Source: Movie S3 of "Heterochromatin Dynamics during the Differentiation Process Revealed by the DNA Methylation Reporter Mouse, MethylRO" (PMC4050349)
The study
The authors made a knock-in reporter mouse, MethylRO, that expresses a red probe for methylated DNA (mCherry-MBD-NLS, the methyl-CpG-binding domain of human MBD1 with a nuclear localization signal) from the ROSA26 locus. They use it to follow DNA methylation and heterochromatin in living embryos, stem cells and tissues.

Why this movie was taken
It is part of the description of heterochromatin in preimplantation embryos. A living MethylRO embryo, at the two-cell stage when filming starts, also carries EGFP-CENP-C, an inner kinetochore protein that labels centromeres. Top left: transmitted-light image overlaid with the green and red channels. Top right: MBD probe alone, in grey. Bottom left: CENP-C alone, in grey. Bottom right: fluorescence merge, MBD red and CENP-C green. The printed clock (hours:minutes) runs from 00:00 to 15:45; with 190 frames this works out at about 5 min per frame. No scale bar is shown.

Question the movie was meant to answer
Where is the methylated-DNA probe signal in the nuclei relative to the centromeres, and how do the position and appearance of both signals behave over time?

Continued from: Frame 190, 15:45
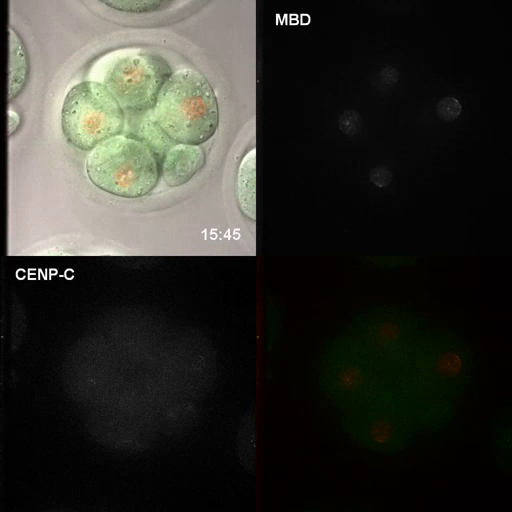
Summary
MethylRO shows where methylated DNA is concentrated, while CENP-C marks centromeres. In interphase, most CENP-C puncta in focus lay on or beside MBD foci, over a dimmer nucleoplasmic signal. The two blastomeres entered mitosis about 65 minutes apart, near 00:24 and 01:29, and cleaved by 01:34 and 02:24. MBD dispersed at entry, probably as envelopes opened, and brightened on compact chromosomes at mitotic exit. CENP-C persisted through the first division and led the separating sets poleward at 01:24. Nuclei then swelled and regained foci; all four were in interphase by 02:50.

During the next ten hours or so, blastomeres repacked, one passed out of view, and foci and centromeres often lay around probable nucleolar precursor bodies. About eight hours after its birth, each nucleus in focus lost MBD focus contrast while CENP-C stayed crisp, then recovered. The three visible cells lost nuclear probe between 13:25 and 13:40 and separated chromosomes at 14:10, 14:45 and 14:55; a further mass at 14:10–14:20 was probably the hidden cell's. At 15:45 four interphase nuclei are visible, two of them sisters, but eight cells cannot be confirmed, and there was no compaction.

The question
The movie answers most of it. Position is clear: at 00:00, 04:00, 09:00 and 13:00, most CENP-C puncta in well-focused nuclei lie on bright MBD signal, well above what a rotated image gives, though MBD also spans the nucleoplasm and not every focus pairs with CENP-C. Behaviour through division is clear at 00:24–02:50: CENP-C persists where focus allows, while MBD disperses, recovers on chromosomes and resolves into foci near centromeres. In four-cell interphase, changes shared by both markers (03:25–03:45, 05:50–06:00) are probably rotation or depth, whereas the MBD-only fade at about 08:00–11:00 is probably real. After the later cleavages the pairing seems to return, but CENP-C is too faint at 15:45 to test it. Brightness does not measure methylation here.

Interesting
1. MBD recovers between 01:14 and 01:24, before a round nucleus is visible; its summed signal on the chromosomes roughly doubles. Renewed chromatin binding may precede full nuclear import. The timing is clear; the mechanism is uncertain. Imaging with an envelope marker and an NLS-only control, plus photobleaching recovery, would separate binding from import.

2. MBD foci fade and return without CENP-C changing, in birth order: weakest at about 09:50 in the older nucleus, then about 10:20 and 10:45 in the younger pair. In another embryo of the study, MBD foci weaken as PCNA foci form on them, so replication of satellite DNA is a likely cause. I am fairly sure of the fade and moderately sure of the cause; loosening and half-methylated DNA remain unseparated. PCNA, CENP-C and MBD imaged together in three dimensions would test it.

3. The hour-long lag between the two lineages is not kept at chromosome separation, and mitosis length differs between cells. Separation followed probe loss by about 50 and 45 minutes at the two-cell stage, but by 45, 80 and 75 minutes at the four-cell stage, and a younger cell (14:10) separated before an older one (14:45). Slow chromosome alignment, a checkpoint delay or light damage could each contribute. The times are good to about five minutes, but this is one embryo and one plane. Volumetric lineage tracking in many embryos, with and without checkpoint inhibition, would test it.

